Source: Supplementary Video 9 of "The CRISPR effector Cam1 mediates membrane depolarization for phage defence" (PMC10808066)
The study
The authors ask what Cam1, a protein with a predicted transmembrane helix and a domain that binds type III CRISPR second messengers, does in bacterial immunity. Cam1 from Nitrosococcus halophilus (NhCam1) is expressed with a Staphylococcus epidermidis type III-A CRISPR system in Staphylococcus aureus RN4220.

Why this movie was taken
It is one of a set comparing CRISPR constructs during phage infection. These cells carry NhCam1 and dCas10 (Cas10 with its DNA-cutting HD domain inactivated); the spacer, spc43, targets a phage transcript made late in the lytic cycle. The phage, ΦNM1γ6-GFP, expresses GFP early in infection, so green reports phage gene expression in a cell. Single panel: phase contrast (grey) with GFP (green), in a microfluidic plate. Imaged every 2 min for 17 h; printed clock 0 to 1020 min. BHI growth medium flowed for the first hour, then phage (about 10^7 PFU per µl) for 15 min, then BHI again; a label at lower left names the medium. No scale bar is visible in the two frames checked.

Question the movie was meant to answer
What happens to individual cells after phage exposure when NhCam1 is present without Cas10 nuclease activity and the target is expressed late?

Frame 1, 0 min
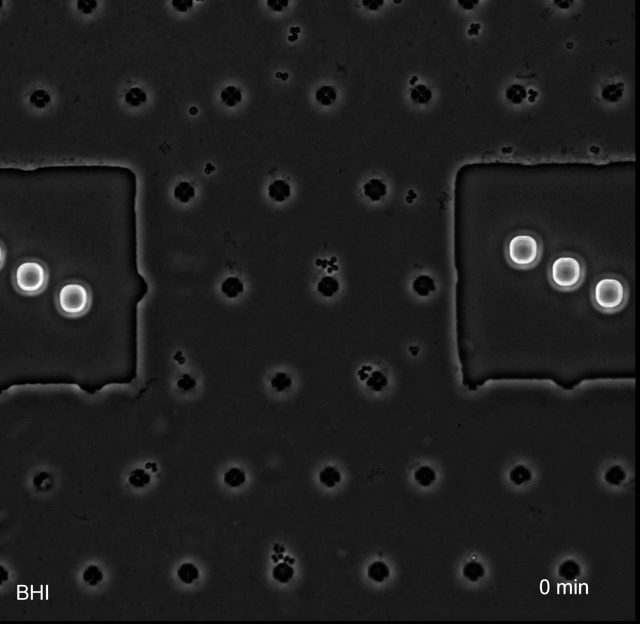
These Staphylococcus aureus cells carry a type III-A CRISPR system rebuilt so that protection must come largely from signalling. In type III systems generally, a Cas10-Csm complex pairs its guide RNA with a phage transcript; Cas10 then cuts DNA through its HD domain, while its Palm domain makes cyclic oligoadenylates that switch on effectors. Here the HD domain is inactivated, so second messengers should still reach NhCam1, whose predicted transmembrane helix suggests it acts at the membrane. Target-RNA cutting by the complex may remain, but phage DNA should escape Cas10 cleavage.

Because spc43 recognises a late transcript, an infected cell should express early genes, including GFP, before immunity is triggered. The experiment asks whether such cells then lyse, stop growing or recover.

At present the cells are uninfected, in BHI an hour before phage arrives. Most sit as small clusters of two to about eight phase-dark cocci, as expected when S. aureus daughters stay attached after dividing in successive planes; at least one coccus lies alone. Their dense, compact bodies suggest intact cells, though one frame cannot show growth. No GFP is visible, consistent with no phage gene expression. The larger, evenly spaced lobed objects are probably chamber supports, not bacteria.

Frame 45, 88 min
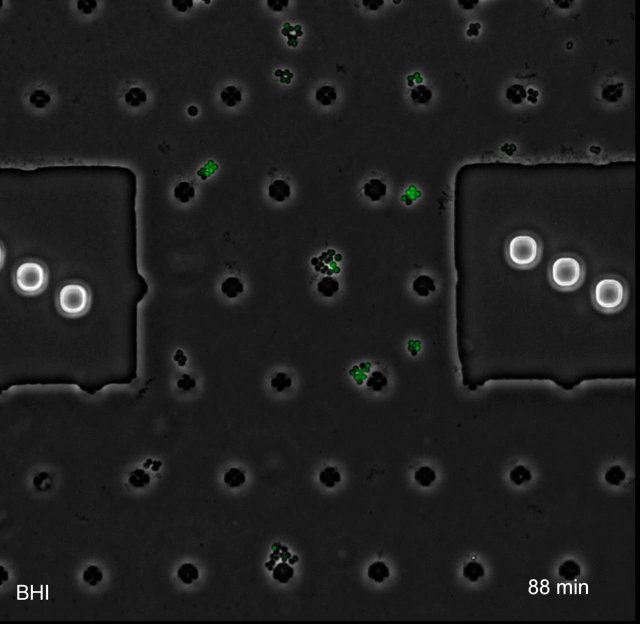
Phage has now entered many of the cells and its early genes are being expressed. During the hour in BHI the cocci grew and divided, confirming they were healthy: several clusters roughly doubled, such as one going from about three cells to six or more, while a few barely grew. Phage medium was flowing at 74 min with no visible GFP; by 88 min, back in BHI, most clusters contain GFP-positive cells. That lag of under half an hour fits adsorption, DNA injection, early transcription and GFP maturation.

Infection is uneven. Neighbours within a cluster range from bright to dark, and some clusters show no signal, probably because cells received phage at different times, in different numbers or not at all.

GFP-positive cells remain intact, with no clear lysis. GFP also shows that immunity has not prevented early expression, as expected for a late target. Whether the spc43 transcript has appeared, or NhCam1 has been activated, cannot be seen yet.

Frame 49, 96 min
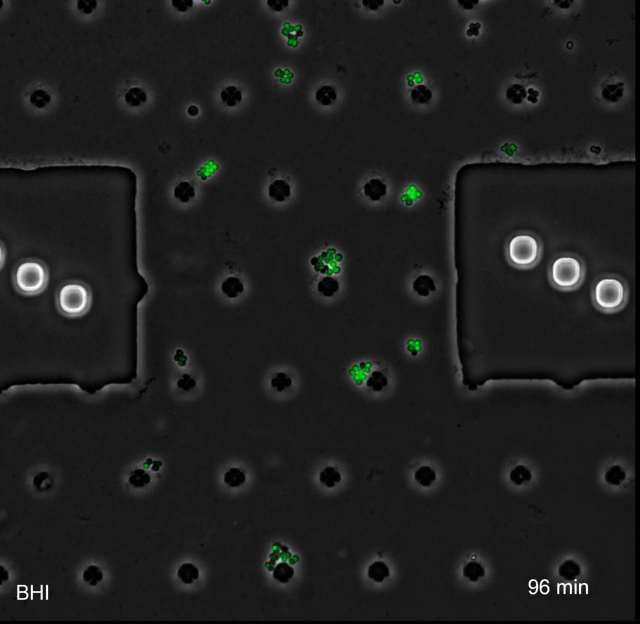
Phage gene expression is intensifying in infected cells and becoming detectable in more of them. GFP climbs steadily in the cocci that lit first, so these cells still have working ribosomes and energy, although maturation of GFP already made could account for part of the rise.

Previously dark cells also turn positive: several in the large central cluster, and at least one or two in small clusters that showed no signal at 88 min. With phage already washed out and no infected cell seen to burst, these are probably first-round infections that began later or with fewer phage genomes, rather than spread from neighbours. A few clusters remain dark, so they are either uninfected or below detection.

The cocci stay intact, and cell number barely changes, which over eight minutes cannot establish growth arrest. There is no visible sign yet of NhCam1 acting: if it disabled the membrane and shut down metabolism, GFP accumulation should slow, probably only after the late spc43 target is transcribed.

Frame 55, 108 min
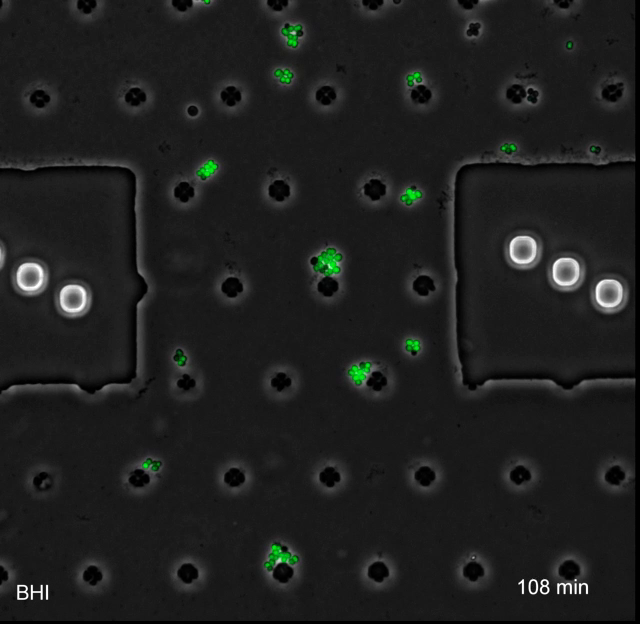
Phage early expression is now reaching the slower cells, so the infected population is becoming more uniform, and the first infected cells are already failing. Nearly all cocci in the large central cluster now make detectable GFP, apart from one that stays dark, and small clusters that held one or two positive cells at 96 min now hold several. At least one dark cluster has turned faintly positive, while others remain at or below detection. The gradual, cell-by-cell rise still fits late-starting first-round infections.

In one cluster bright since 88 min, a GFP-positive coccus at the edge becomes a small dark body between 102 and 104 min, and the cluster's total GFP falls by about a fifth in the same two minutes, so GFP was really lost rather than a dark cell rolling into view. A second cluster, near the top of the field, loses a bright coccus in the same way between 106 and 108 min. Losses this abrupt suggest phage lysis, about 45 min after phage first arrived.

Most infected cells remain intact. At 33 to 48 min after phage exposure, late transcription has probably begun in some, yet neither Cam1 activity nor growth arrest can be inferred.

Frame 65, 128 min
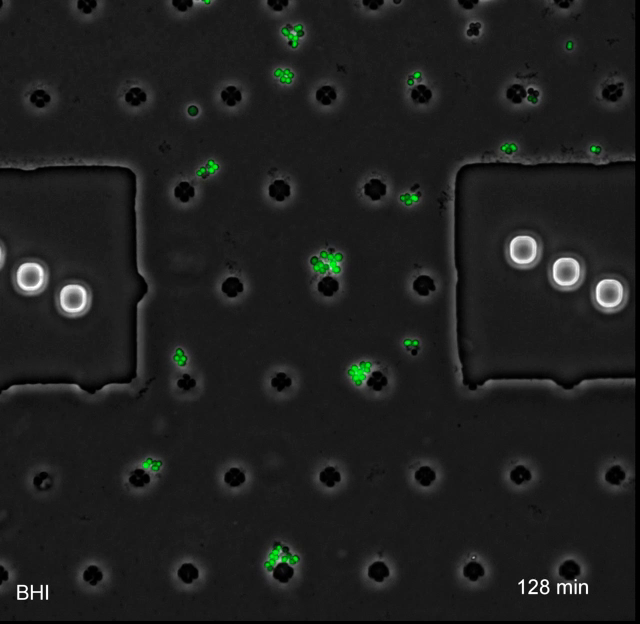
More infected cells are now bursting, so in these cells Cam1 has not stopped the lytic cycle. Individual bright cocci lose their GFP within a few minutes: one cluster of four is down to two bright cells beside a dark remnant, the elongated cluster drops several around 118 to 122 min, and gaps open in the large central cluster by 128 min. With the two losses seen by 108 min, bursting runs from roughly 45 to 65 min after phage first arrived. Loss this abrupt, leaving remnants or empty spaces, points to wall rupture, probably by phage holin and endolysin; depolarisation alone would not release GFP.

Many neighbours stay bright and intact, either at an earlier stage or held back by immunity.

One cluster with no detectable GFP at 108 min is now partly GFP-positive, as are the dark coccus beside the central cluster and, faintly, a lone coccus. These are probably late first-round infections, though phage from earlier lysis could contribute.

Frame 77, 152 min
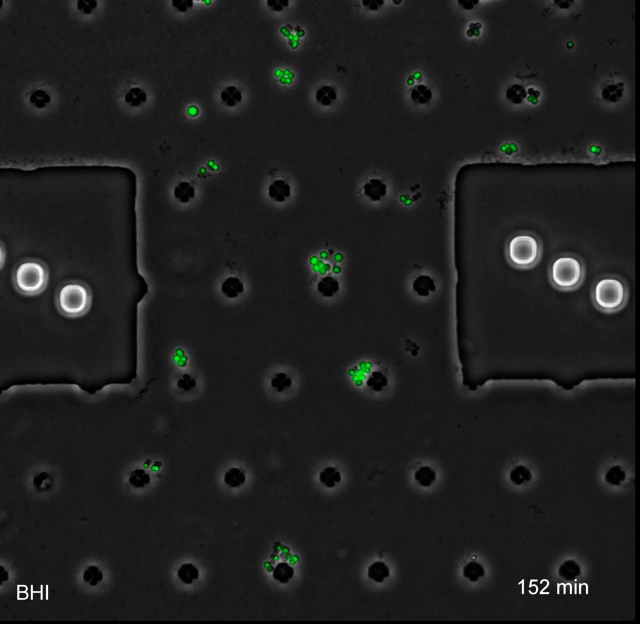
Infected cells keep lysing, but one by one, and a second group remains intact and bright well beyond the first bursts. One small cluster loses its last two GFP-positive cocci between 128 and 140 min, leaving only dark remnants. Other clusters shrink to two or three bright cells, the large cluster near the bottom of the field loses over half its GFP, mostly between 144 and 152 min, and the central cluster opens up further over the same minutes. This stagger probably reflects different infection times or phage doses, and perhaps unequal Cam1 signalling.

Several compact clusters keep their GFP with little change in cell number, about 75 min or more after phage exposure. Cam1-driven depolarisation could arrest such cells with their walls intact, but slow infection could also halt division, so their later fate must decide.

Phage expression is still starting elsewhere: the faint lone coccus brightens strongly and enlarges without dividing, showing that it can still make or mature GFP, and a previously dark cluster turns weakly positive from about 140 min. That late onset would fit second-round infection by phage from lysed cells, although delayed first-round infection remains possible.

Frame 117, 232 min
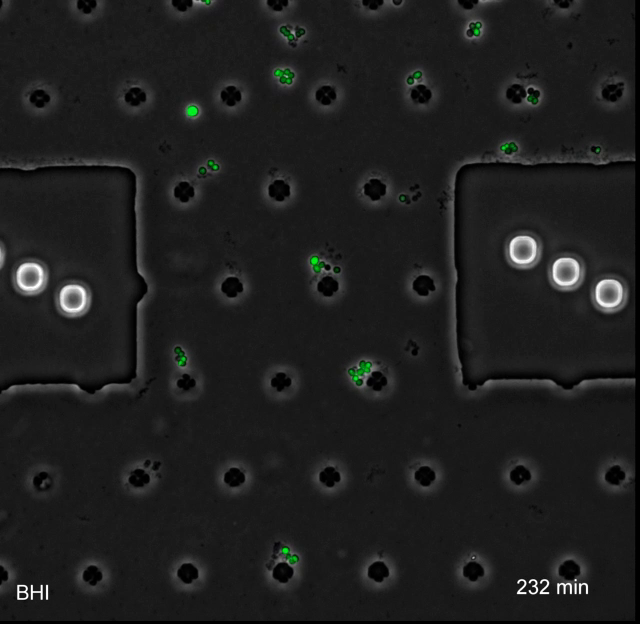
Lysis continues but slows, leaving a set of infected cells that neither burst nor divide. The large central cluster loses several cocci by 166 min, one small cluster loses its last GFP-positive cell between 178 and 192 min, and a swollen bright coccus above the right chamber block empties between 230 and 232 min. Late-cycle phage functions therefore still get through despite spc43 and NhCam1.

The survivors are now more informative: over 150 min after exposure, several compact clusters keep nearly the same cells, far beyond the normal doubling time of *S. aureus* in rich medium. Their GFP holds or slowly dims, which without growth cannot be dilution. Cam1 depolarisation with stalled synthesis would fit, but so would bleaching or an unproductive infection; a companion recording of cells without a targeting spacer also contains GFP-positive cocci that stay intact and undivided for hours, so standstill alone does not identify Cam1. In the central cluster, one already dim coccus turns dark within several minutes by 216 min yet stays compact, so loss of GFP need not mean immediate disintegration.

Arrest is not uniform shutdown. The lone coccus keeps enlarging and brightening without dividing, so it remains metabolically active, although it had been growing without dividing since before phage arrived. The cluster weakly positive at 152 min now expresses GFP more strongly, and another cluster gains a faintly positive coccus after about 190 min.

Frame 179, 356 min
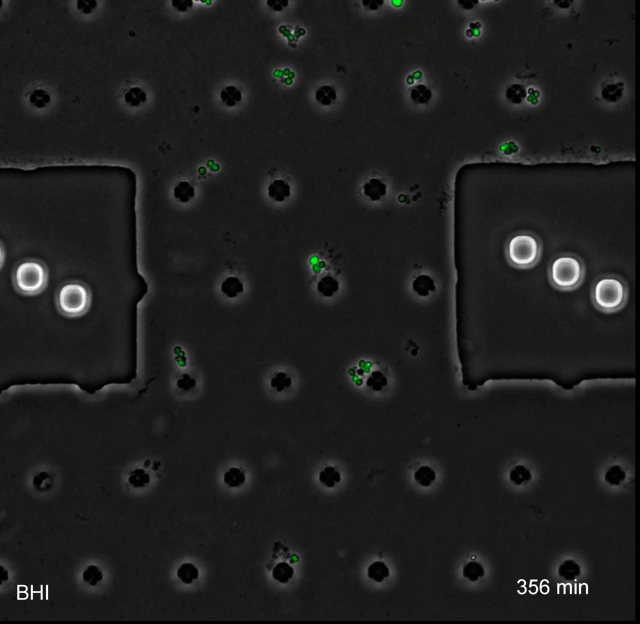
Two fates are separating: delayed lysis and prolonged, non-dividing survival. The enlarged lone coccus loses all its GFP between 254 and 256 min, leaving a dark body that shrinks to a small remnant by 274, so it burst about 135 min after its GFP appeared: a slow lytic infection. Single cocci in several other clusters also fail between about 246 and 264 min. One near the bottom of the field goes dark within about four minutes, stays round for roughly ten more, then shrinks, as if its contents leaked before the wall gave way. In the central cluster a dim cell and then the compact dark one disappear, through lysis or detachment.

Most remaining clusters neither divide nor regrow nearly 4.7 h after phage washout. Their GFP mostly fades slowly, suggesting little new synthesis, consistent with Cam1 membrane depolarisation but also with bleaching or stalled infection. Between about 330 and 346 min a few cells in two clusters go dark, so arrest does not guarantee survival.

A dark coccus at the upper edge, like the lone one, had not divided since the start; it first shows GFP at about 264 min and is strongly positive by 294 min, probably after second-round infection by released phage.

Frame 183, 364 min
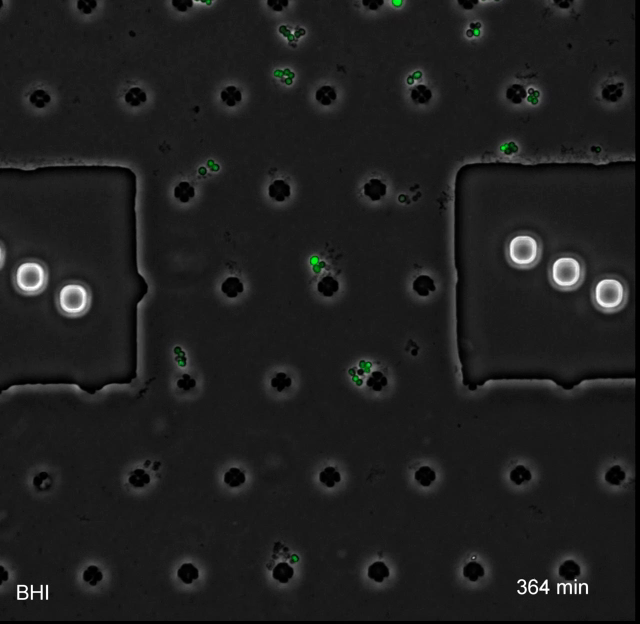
The infected survivors are still arrested: over these eight minutes no coccus clearly bursts, divides or newly switches on GFP. The remaining clusters keep the same cells, and small brightness differences between them are no larger than frame-to-frame flicker. Eight minutes is too short to judge growth alone, but it extends a standstill that has now lasted nearly five hours after phage washout in fresh BHI.

Retained GFP shows that these cells' envelopes still hold protein, but not that their membranes are energised. Cam1-driven depolarisation could therefore leave them looking exactly like this, as could a stalled infection.

The upper-edge coccus, GFP-positive since about 264 min, is still bright and intact 100 min later. If it was infected in a second round, it has already outlasted the 45 to 65 min after exposure at which many first-round cells burst. That could reflect immunity holding it back, but the earlier lone coccus lysed only after more than two hours, so its fate remains open.

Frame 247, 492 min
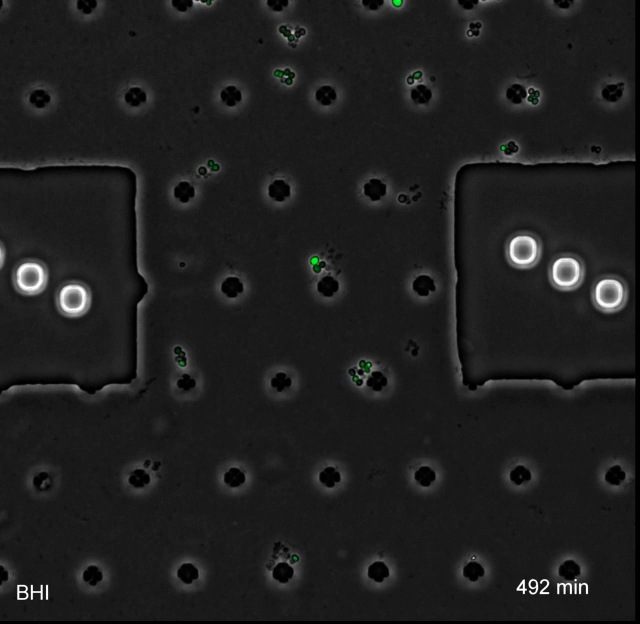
The infected survivors remain arrested and have lost much of their GFP: about seven hours after phage washout, in fresh BHI, no cluster has regrown and no resident cell newly switches on GFP. Most cocci keep their places and outlines while dimming. The dimming runs together across most clusters, chiefly between about 360 and 425 min, then largely levels off, so a shared cause such as bleaching or a change in imaging is likelier than each cell failing separately. Synthesis is evidently too low to offset it. Cam1 depolarisation would fit, but membrane potential is not measured here.

A few cells go further. In a small cluster near the top of the field, a GFP-positive coccus is lit at 430 min but dark at 434 while its body remains, and a coccus above the right chamber block dims sharply between 420 and 430 min; late lysis or envelope failure is likely in both. Other faint cells drop to background more gradually. Some then look like pale rings, but neighbours that keep GFP look similar, so this appearance alone does not show that they have emptied.

The upper-edge coccus stays bright almost 230 min after its GFP appeared, outlasting the lone coccus that burst after just over two hours. This strengthens the case for blocked or stalled infection, though immunity remains unproven.

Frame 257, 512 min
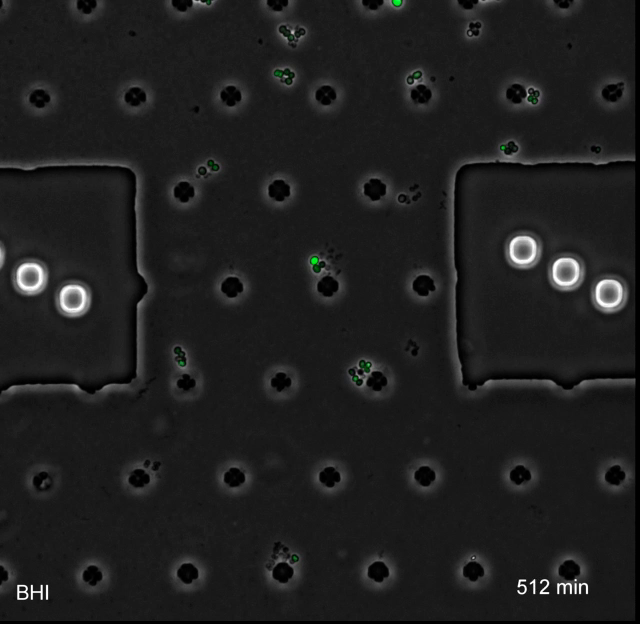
The infected survivors remain arrested. Over these 20 minutes, close to a normal *S. aureus* doubling time in rich medium, no coccus clearly divides, bursts or newly expresses GFP, and small brightness changes stay within flicker. Because fresh BHI has flowed for about seven hours, nutrient shortage is unlikely to explain the standstill. Cam1-driven membrane depolarisation would, but so would a stalled infection or cells already dead with intact walls.

GFP retention still differs between cells: the upper-edge coccus and one coccus in the cluster between the two large chamber blocks stay much brighter than the rest. They probably accumulated more GFP before synthesis stopped, or lose it more slowly, so brightness alone does not show that they are alive.

One isolated dark, GFP-negative body vanishes between 498 and 502 min. Such an abrupt loss most likely means the flow carried away a remnant, not a new lysis.

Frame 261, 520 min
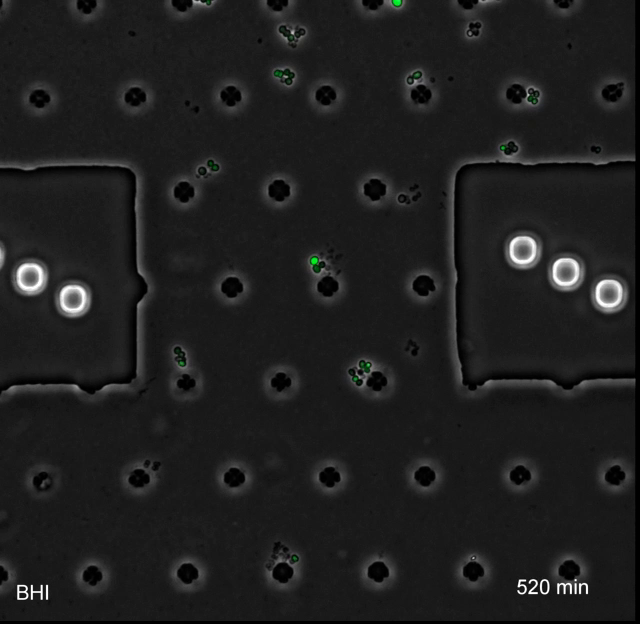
The infected survivors remain arrested, with no clear lysis, division or new GFP expression over these eight minutes. The same cocci keep their places, and their small GFP differences are within flicker, so there is no sign of renewed phage gene expression or of recovery in fresh BHI.

The GFP-negative bodies are not growing either, now more than seven hours after phage washout. Uninfected, healthy cells should have formed large clusters by now, so these bodies are probably lysis remnants or dead or arrested cells that lost their GFP. In this field, then, any restraint of infection by Cam1 has not led to visible regrowth. Cam1 depolarisation could hold the intact cells in this state, but stalled infection or death without wall rupture would look the same.

A small dark body appears at 520 min beside the remnant of the lone coccus that burst earlier. Its sudden arrival without GFP suggests a drifting cell or remnant, not division.

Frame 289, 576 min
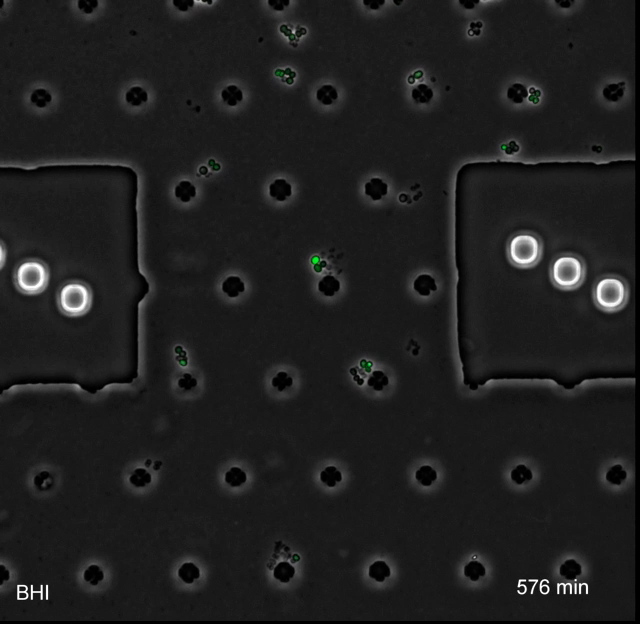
Arrest continues to hold most infected survivors, but it is failing in a few cells. The upper-edge coccus, still strongly GFP-positive at 530 min, loses its signal over the next ten minutes or so and leaves a dark body. Loss this fast after about four and a half hours of expression points to late lysis or envelope failure rather than fading. Although it sits at the field edge, the field shift is too small to account for the loss. Its long survival therefore reflected delay rather than stable protection, whether Cam1 or a stalled infection held it back. A second, dimmer coccus at the same edge, positive since the first wave of infection, also goes dark between 540 and 548 min.

In the cluster at the lower left of the second chamber block, a bright coccus loses its GFP between 524 and 530 min and its neighbours sink to near background by 576 min, while their bodies stay in place and adjoining cells keep GFP. This probably reflects leakage or rupture cell by cell.

Elsewhere the same cocci persist without division or new GFP, over eight hours after washout, so no population recovery is visible. Retained GFP still cannot show which of them are alive.

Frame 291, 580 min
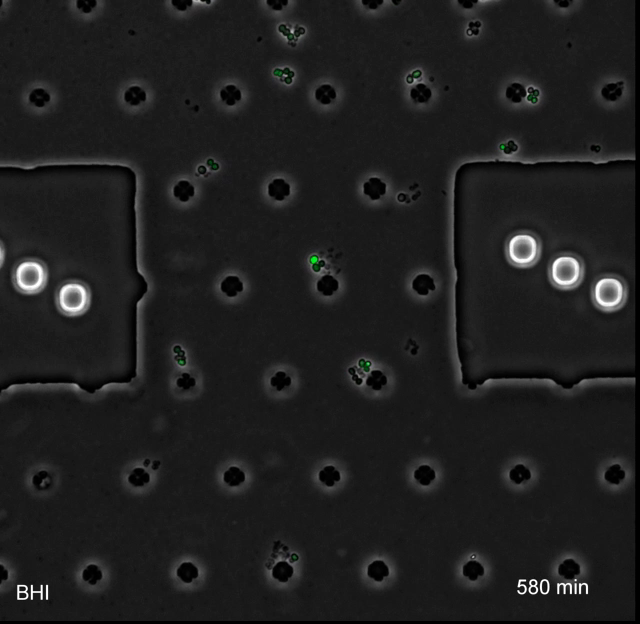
The infected survivors remain arrested, and no further cell fails during these four minutes. Earlier lysing cells lost their GFP within a few minutes, so a burst would probably have shown; instead every GFP-positive coccus keeps its signal and place within its cluster, including the brightest one between the two chamber blocks. Those envelopes still hold protein, which says nothing about whether their membranes are energised.

The cocci that had dropped to near background by 576 min stay dark with their bodies in place, so their loss of GFP was not flicker. Bodies that persist without GFP fit leaky or ruptured cells whose walls have not fully broken down.

Four minutes is too short to judge growth, and nothing here separates Cam1-driven depolarisation from a stalled infection or death with an intact wall.

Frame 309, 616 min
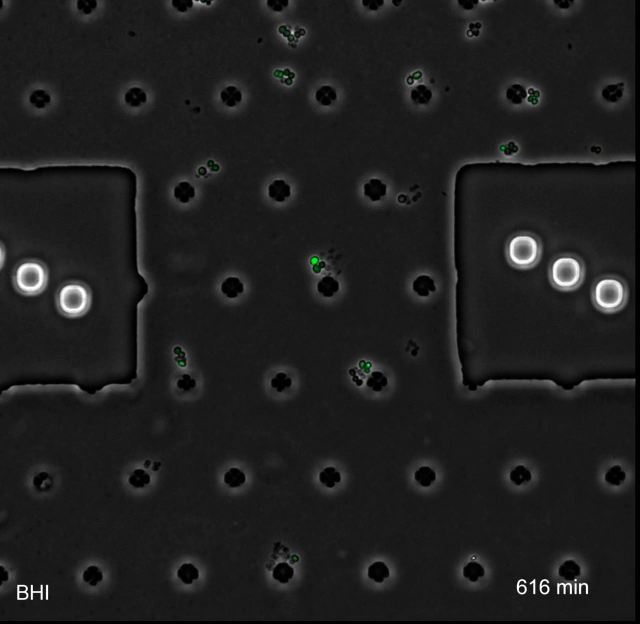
The infected survivors stay arrested, with no clear division, burst or new GFP expression over 36 minutes, longer than a normal *S. aureus* doubling time in rich medium. The same cocci remain in every cluster, now about nine hours after phage washout. Any dimming is no larger than flicker, so GFP is being neither visibly replenished nor rapidly lost, and the envelopes of these cells still retain protein.

The losses seen between 524 and 576 min therefore did not start a wave of lysis. They look like sporadic failures of single cells, which would fit differences in how far each infection progressed or how strongly NhCam1 was activated, though neither is measured.

The GFP-negative bodies neither grow nor light up, so there is no sign of recovery or of a further infection round. Probably few active hosts remain here, and flow carries away released phage. Long-lasting Cam1 depolarisation remains compatible with this standstill, as does death with an intact wall.

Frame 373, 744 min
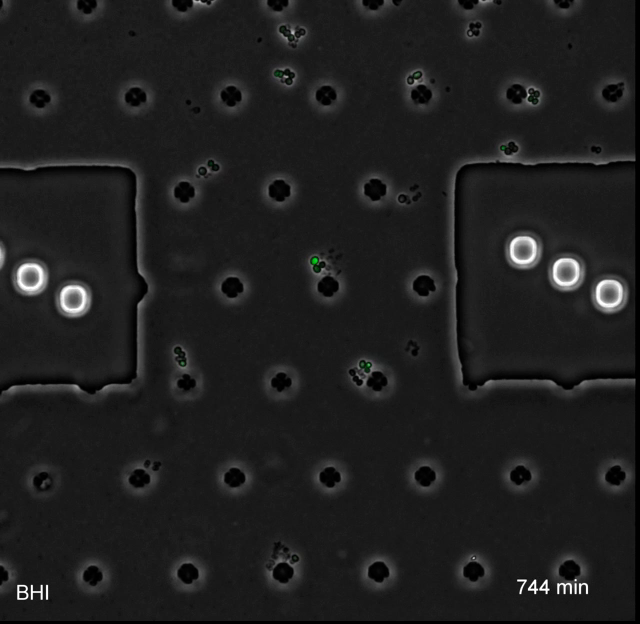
The infected survivors remain arrested, and their GFP pool has fallen further without being replaced. Over 128 min, enough for four or more normal *S. aureus* doublings in rich medium, no coccus visibly divides, bursts or switches on GFP. The same bodies keep their places more than 11 hours after phage washout.

GFP that was nearly steady from 570 to 616 min now drops in every cluster, by about half in several, and the brightest coccus between the chamber blocks loses about a third. The last GFP-positive coccus in the cluster near the bottom of the field fades almost to background while its ring-like body stays in place. Because the loss is gradual and shared, it differs from the single-cell failures at 524 to 576 min. Bleaching from repeated imaging, or small focus changes, is the likeliest cause, with slow protein turnover or leakage possible; synthesis is too low to offset it.

Lasting Cam1 depolarisation would explain this inactivity, but so would death with an intact wall. Without recovery or a membrane-potential readout, the two cannot be separated.

